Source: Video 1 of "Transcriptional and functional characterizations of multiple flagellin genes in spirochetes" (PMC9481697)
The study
The authors work with the oral spirochete Treponema denticola, whose flagella lie inside the cell, between the outer membrane and the cell cylinder. They ask what four flagellar filament proteins (FlaA, FlaB1, FlaB2, FlaB3) do, using mutants that each lack one of the genes.

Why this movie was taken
It belongs to a set of five videos of live cells, apparently one for wild type and one for each deletion mutant. This first one is probably the wild type (ATCC 35405), but the caption does not name the strain. Unlabelled cells are seen by dark-field microscopy, bright on a black background; there is no fluorescent marker. One panel. For tracking, the paper mixed cells with methylcellulose (1% final) and recorded for up to 30 s; this clip was probably made that way, but its frame interval is not stated. The X and Y arrows at lower left are each labelled 30.00 µm.

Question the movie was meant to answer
Do the cells of this strain move, and if so, how and how fast, for comparison with the other strains?

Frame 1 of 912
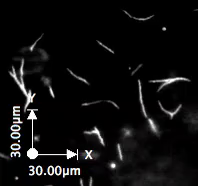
Treponema denticola swims by turning flagella it keeps inside its own body. Rotary motors near each pole drive filaments that run through the periplasm and overlap around mid-cell. FlaB proteins build the filament core in spirochetes and FlaA is usually associated with its sheath. Because the filaments press on a flexible cell cylinder, their rotation bends and rolls the whole cell. In earlier work this species could not swim in medium without polymer, but travelled smoothly at about 6 µm/s in 1% methylcellulose [PMC7225975]. This clip, probably wild type, should set the baseline of swimming against which loss of each flagellin is judged.

One frame cannot show whether any motor is turning. The cells, seen by the light they scatter, lie dispersed at many angles. The shortest isolated ones look about 8–11 µm long, though a cell tilted through the fluid appears shorter than it is. Others reach 20–40 µm, and the longest has a faint gap partway along, so it is probably two cells end to end, either unseparated daughters or cells lying in line. Y-shaped and branched groups are most likely several cells touching or stuck together, since spirochetes do not branch. Many bodies curve gently, which fits a flexible cylinder, but the fine coiling is not resolved here. Blurred portions lie out of focus, so some cells do tilt through the depth.

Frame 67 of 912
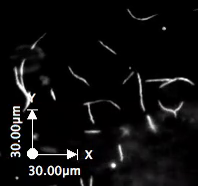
Some cells are swimming under their own power. One cell of the forked pair near the centre travels about 16 µm, slightly more than its own length, passes its stationary neighbour and reaches the curved cell beyond. It moves pole-first along its long axis, as expected if its periplasmic flagella are rolling the body through a viscous medium. A faint, out-of-focus cell crossing the scale bar is faster: it covers about 28 µm lengthwise, so swimming is not confined to the focal plane. The short oblique cell beside the upright one barely moves for the first third, then advances 7–8 µm in another direction. Small in-focus particles nearby stay put, so flow in that plane cannot explain the in-focus runs.

If the clip spans roughly 30 s, the forked-pair swimmer averages about 7 µm/s and the blurred cell about 13 µm/s, but the frame interval is unknown. Many neighbours shift only slightly, perhaps because they adhere to glass or each other, or their motors are paused or unproductive.

The fork was therefore two cells crossing or touching, not a branch. The long line also holds two cells: the front one moves about 4 µm, the rear one less, widening the gap.

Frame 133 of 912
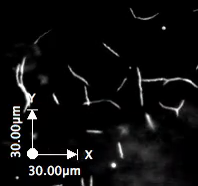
The leading swimmer keeps its heading through an obstacle. It passes beneath or above the curved cell near the centre and advances about 12 µm, pole-first and without reversing, while the curved cell barely moves, so the two are probably at slightly different depths. Such a sustained run suggests that the motors at the two poles stay coordinated. In the standard model of spirochete swimming, the motors at opposite ends must turn in opposite senses; otherwise the cell twists without travelling [PMC7225975]. The rotation itself is not resolved here.

The blurred fast cell keeps its run too and nears the edge of the field at left. The short oblique cell holds its course for about 6 µm. In the forked pair to the right, the two members slide 3–4 µm in opposite directions, confirming separate, self-propelled cells. Several others creep 2–4 µm along their own axes while the round particles stay fixed, so more of the population is motile than the earlier interval suggested. The wide spread in speed probably reflects differences in surface contact or motor state.

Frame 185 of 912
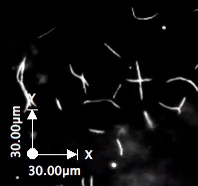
Several cells keep swimming along their own axes, and the system shows that neighbours cross without sharing a path. The cell forming the crossbar of the T travels about 10–11 µm pole-first. It pulls clear of the long curved cell, showing that the small branch there was two overlapping poles, then slides across the upright cell. It keeps its heading and a nearly steady pace, while the upright cell moves about 4 µm almost at right angles to it. Neither is dragged along, so they are probably at slightly different depths or only lightly touching.

The leading swimmer advances another 7–8 µm and reaches a second bent cell, while the short oblique cell holds course for 5–6 µm. None of these swimmers reverses. With the particles still fixed, these differing headings again point to propulsion from within each cell, presumably by periplasmic flagella.

If the clip lasts about 30 s, the crossbar cell averages roughly 6 µm/s, close to the speed reported for this species in 1% methylcellulose [PMC7225975], so that timing is plausible. Other cells creep 1–5 µm, the short cell near the scale bar fastest at about 4 µm. Some change curvature, which fits a body flexed by its flagella, though rolling could also alter the curve seen.

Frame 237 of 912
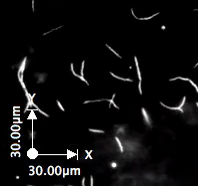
The cells keep turning periplasmic rotation into steady pole-first runs, even where bodies touch or overlap. The crossbar cell slides another 11–12 µm and clears the upright cell. Its leading end veers and its body bows, so it is now steering along a shallow arc. The upright cell still creeps about 3 µm at right angles but now has a kink near the crossing. Contact may have flexed it, though its own flagella bending the cylinder could do the same.

The leading swimmer threads past the second bent cell by 8–9 µm, and the short oblique cell crosses the long bent cell by 6–7 µm. Neither obstacle is carried along, so any adhesion between them must be weak.

One cell also extends about 11 µm out of the bundle on the left, showing that at least this member can still move and is not firmly bound. None of these swimmers reverses. On the assumed 30 s timing they average 4–7 µm/s, still well below the blurred cell that swam across the scale bar earlier.

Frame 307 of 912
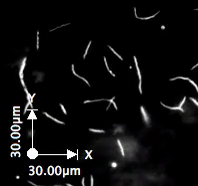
The cells still make long runs, but two now reverse, so propulsion can be switched as well as sustained. The cell beside the large bright particle, which had crept away from it pole-first, pauses for about a second and then backs about 2 µm along its own axis toward it. The short oblique cell advances 4–5 µm over the long bent cell, then slides back about 2 µm. The particles stay put, so flow did not push them. Reversed rotation of the motors at both poles would do this; elastic recoil from a contact could also explain the oblique cell.

Two other cells shed their contacts completely. The leading swimmer draws its trailing pole off the second bent cell and travels about 14 µm. The cell leaving the bundle moves 11–12 µm until its whole body is free, so the bundle held it only loosely.

The crossbar cell turns by about 40° while advancing 11–12 µm. Its leading pole changes direction and the body follows, without a stop or reversal. Asymmetric bending by the flagella could steer it, although drag near a surface could too.

A fast swimmer enters from the upper left and covers about 25 µm, unevenly: it slows midway, then recovers. On the assumed 30 s timing it averages about 11 µm/s. Its beaded outline hints at coiling along the body.

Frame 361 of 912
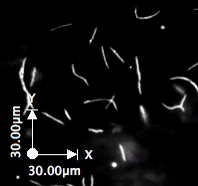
The cells keep up pole-first runs and also swim through the depth of the fluid. The fast cell at left covers about 24 µm with uneven steps but no stop or reversal, veering slightly off its straight course. On the assumed 30 s timing it averages 13–14 µm/s, faster than before. Its beaded body broadens and softens as it passes the blurred object, probably because it leaves best focus.

Another cell crosses the pole of the Y-shaped group at right and advances about 14 µm, still blurred. The group stays put, so they most likely lie at different depths. Two cells near the centre move about 10 and 6–7 µm; the slower one straightens its bent rear as it goes. The short cell beside the scale bar creeps on about 5 µm, then pauses.

The cell that reversed beside the bright particle backs up another 3–4 µm with its body now straight. So long a retreat is hard to explain as recoil and fits a maintained switch in motor direction. The oblique cell backs slightly further, then halts.

In contrast, the short horizontal cell takes on a zigzag shape with almost no net travel. In the standard model, motors turning in the same sense at both ends twist the cell without moving it [PMC7225975]; that could produce this shape, though rolling could also expose an existing bend.

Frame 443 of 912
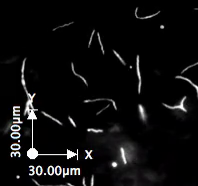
The periplasmic flagella sustain the fastest run through a crowd and through depth, while a slower swimmer turns back. The cell at left crosses the bundle, its body blurring, and covers about 37 µm at a fairly steady pace without reversing; it veers as it leaves the bundle and can be followed past the scale-bar label. On the assumed 30 s timing that is 13–14 µm/s, matching the last interval. The bundle is not carried along.

The leading swimmer, which had run one way since the start, finishes about 3 µm of travel, stands still for roughly a second, then backs about 4 µm along its own axis. The whole body moves and nothing visible blocks its path, so its motors have probably switched direction together. Its neighbour keeps running about 10 µm meanwhile, so the switch belongs to the single cell.

The short cell beside the scale bar waits through the first third, then resumes for about 6 µm in its old direction, as if its motors had regained coordination or a surface contact had released. The thin oblique cell also resumes its earlier course, slides 7–8 µm and comes free of the long bent cell, so contact does not trap it.

The blurred cell near the Y-shaped group fades as it leaves focus. The zigzag cell stays in place again, so its bent shape still brings no useful thrust.

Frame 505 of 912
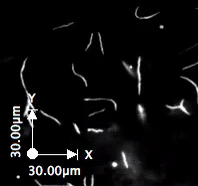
Reversal now appears in both cells of the inverted V near the top. The left one, the former leading swimmer, completes a backward run of about 8 µm in all, then stands almost still with its rear bent. The right one, the former crossbar cell, finishes its forward run with another 2–3 µm, then turns back at once and retraces about the same distance. Both poles of each cell shift together and nothing visible blocks them, so coordinated switches in motor direction are the likeliest cause. The two turn at different times, so no shared push or flow sets the moment.

The cell beside the small particle advances about 10 µm, and its leading end blurs as it noses out of focus; the particle stays put, so the cell probably passes at another depth. The short cell by the scale bar continues its resumed run for about 5 µm, then stops, while the thin freed cell goes a similar distance, turning and bending.

At left, a strand emerges about 8 µm below the bundle as the thickened overlap above thins, so one cell probably slides along its neighbour. In the Y-shaped group, one arm shortens as another lengthens, supporting separate, touching cells. The zigzag cell remains stalled.

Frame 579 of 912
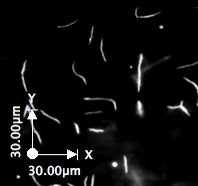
The cells keep swimming by internally driven runs, each on its own heading. A faint, out-of-focus cell of about 18 µm enters from the right and covers roughly 27 µm without reversing, until its leading pole meets the outline of the upright cell. On the assumed 30 s timing that is about 11 µm/s. The upright cell only creeps about 2 µm, so the swimmer is probably at another depth. The cell beside the particle reaches the upright cell's outline and dims as it leaves focus.

The inverted-V pair separates. The right cell continues its backward run for about 5 µm more, about 8 µm since it turned. The left one stands still for the first third, then resumes its original heading for about 5 µm, its second change of direction. A cell that runs, backs up and runs again is probably switching its motors, and flow cannot move the two in opposite directions.

At left, one cell slides about 12 µm out of the bundle and a gap opens behind it, supporting the idea of cells sliding along one another. The short cell by the scale bar has stopped and merely pivots, so runs can end. The zigzag cell flattens without travelling, showing that its bends are changeable.

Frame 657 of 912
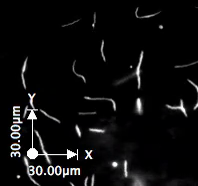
The cells keep converting flagellar rotation into sustained runs, now in opposite directions side by side. The cell leaving the left bundle travels another 14–15 µm, unevenly, until its whole body of about 24 µm is clear, so its neighbours did not hold it. Nearby, another cell runs about 13 µm the other way, which rules out drift as the cause of either run.

The faint swimmer passes completely across the upright cell's outline, advancing about 23 µm (roughly 9 µm/s on the assumed 30 s timing). It is not deflected and stays out of focus, so different depths remain likely. The upright cell creeps only about 2 µm and bends again near the crossing; its own flagella may do this without contact.

In the separated inverted-V pair, the left cell extends its run by 9–10 µm while the right one nearly stops, so each cell's motors are probably controlled independently. The former zigzag cell straightens but still gains no useful distance.

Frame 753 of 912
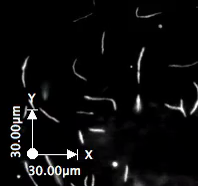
The cells now show most clearly that runs go in three dimensions. The faint swimmer that crossed the upright cell advances about 23 µm (roughly 7 µm/s on the assumed 30 s timing) and fades from its leading pole backward, as expected if the body follows that pole out of focus. Meanwhile another blurred cell gradually becomes visible above the scale bar, probably coming toward focus.

The cell freed from the left bundle holds a steady pole-first run of 16–18 µm, with no reversal. Near the top, the left member of the former inverted V moves at least 12 µm and leaves the field, while a faint cell beside it advances 8–9 µm on a different heading. The right member, which had stalled after its backward run, reverses again: after a wait it moves about 5 µm back toward the top, mostly in one quick step, then stops. So one cell can change direction repeatedly, with pauses between.

The short cell beside the scale bar, stalled earlier, starts again after a brief wait and creeps about 4 µm, so a stop need not mean motor failure. The S-shaped cell loses a bend with little travel, again separating shape change from thrust, although simple rolling could explain it. The upright cell creeps 2–3 µm and keeps most of its bend after the swimmer has gone.

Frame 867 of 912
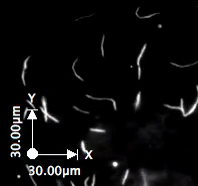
The cells keep swimming through depth, and a run toward focus now complements the earlier run out of it. The blurred cell above the scale bar advances about 14 µm pole-first (roughly 4 µm/s on the assumed 30 s timing), sharpening from its leading pole backward. It crosses a diagonal cell that stays put, so the two overlap or touch only lightly.

The cell freed from the left bundle runs on about 17 µm, dimming and nearly leaving the field without reversing. The short cell beside the scale bar sustains its restarted run for 6–7 µm, supporting the view that its stalls are temporary. The remaining cell of the former inverted V, at rest at first, backs up again by 2–3 µm.

At right, a curved cell creeps about 4 µm until its pole meets an arm of the Y-shaped group, showing how chance contact can mimic branching. The upright cell bends further while creeping 2–3 µm, with no swimmer visible across it. This weakens contact as the cause of its bending and favours its own flagella, though rolling could still expose a fixed bend.

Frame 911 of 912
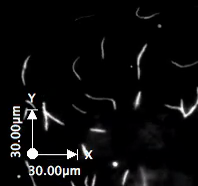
A cell that was at rest starts to swim while its neighbour keeps going. The swimmer above the scale bar advances another 4–6 µm at a steady pace (about 3–4 µm/s on the assumed 30 s timing), and its trailing end now sharpens as it completes the run into focus. The diagonal cell beneath it is the first cell that left the bundle; after that exit it crept slowly back a few micrometres and came to rest. Now it hardly moves for the first third, then gathers speed and slides about 4 µm along its own axis, again away from the bundle. Its trailing pole draws up to the swimmer, turning the X into a false branch. The two headings differ by tens of degrees, so the diagonal cell probably has its own thrust, although contact could have freed it.

The short cell beside the scale bar continues about 2 µm, and a few others creep as far while particles stay fixed.

Overall, these probably wild-type cells swim pole-first with variable speeds. The fastest runs were one-way while in view, but several slower swimmers paused and reversed, some more than once. The flagellins' separate contributions can be judged only against the mutants.

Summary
*Treponema denticola* swims with flagella enclosed in its periplasm. In spirochetes generally, motors near the poles turn these filaments against a flexible cell cylinder, bending and rolling the body; a viscous medium helps turn that into travel. Neither filaments nor rotation is resolved here.

Times assume 912 frames span 30 s. By frame 67 (about 2 s) some cells were swimming pole-first while particles stayed nearly fixed, and a blurred cell covered about 28 µm. Through frames 133–307 (4–10 s) swimmers passed across neighbours without dragging them, and one turned smoothly. Near frames 265–280 (9 s) two slower cells reversed. The longest run in one interval covered about 37 µm between frames 361 and 443 (12–15 s). The leading swimmer backed up about 8 µm over frames 411–475 (14–16 s), then resumed its old heading from about 530; its neighbour turned back near 472 and reversed again near 685. Around frames 579–657 (19–22 s) neighbours ran in opposite directions, and a cell left the left-hand bundle. By frames 753–911 (25–30 s) cells moved through focus, and a resting cell started. Others flexed or crept throughout.

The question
The movie largely answers the question for this strain. It clearly shows that its cells move. Pole-first runs on different headings, with particles nearly fixed (frames 1–185), and opposite runs by neighbours (frames 579–657) rule out flow as the main cause. The fastest runs are one-way while in view; several slower cells pause and reverse along their own axes.

Speed is less certain. Assumed 30 s timing gives 13–14 µm/s for the fastest runs (frames 1–67 and 307–443), 4–7 µm/s for several others and near zero for many cells. The middle group matches the roughly 6 µm/s reported for this species in 1% methylcellulose [PMC7225975], which supports the timing. Distances are scaled, but the rates depend on that timing and miss motion in depth. In the four companion videos, whose strains are not named here, cells creep or turn but make no comparable fast runs: about 8% of bright cell area is vacated every 68 frames here, against 1% or less there. This fits wild type for this strain, but one field each is not a measure of the mutants.

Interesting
First, cells reverse. The cell beside the bright particle crept one way until about frame 240, paused, and ran back from about 280 to the end of the clip; both inverted-V cells changed direction more than once (frames 411–815). The reversals are clear. Their cause is probably a coordinated switch of motors at both poles; in *Borrelia*, loss of the chemotaxis kinase CheA abolishes reversals [PMC7225975]. Tracking a chemotaxis mutant of this species would test it. The short cell beside the scale bar instead moves, pauses and resumes in one direction throughout, which sticking to glass could also explain.

Second, shape change can occur with little travel. The zigzag cell forms and flattens in place (frames 307–657), the S-shaped cell becomes an arc (657–911), and the upright cell's bend deepens with no visible swimmer across it (753–867). Flagella may be flexing the cylinder without useful thrust, but rolling could expose fixed bends. I am moderately confident. Fast three-dimensional imaging, with a motor-deficient control, would test it.

Third, the left-hand bundle loses members as cells slide out (frames 185–657), though one then crept partway back. Motility may disperse loose aggregates, which could matter in oral biofilm. The sliding is fairly certain, its role speculative. Comparing aggregate lifetimes in wild-type and non-motile cells would test it.

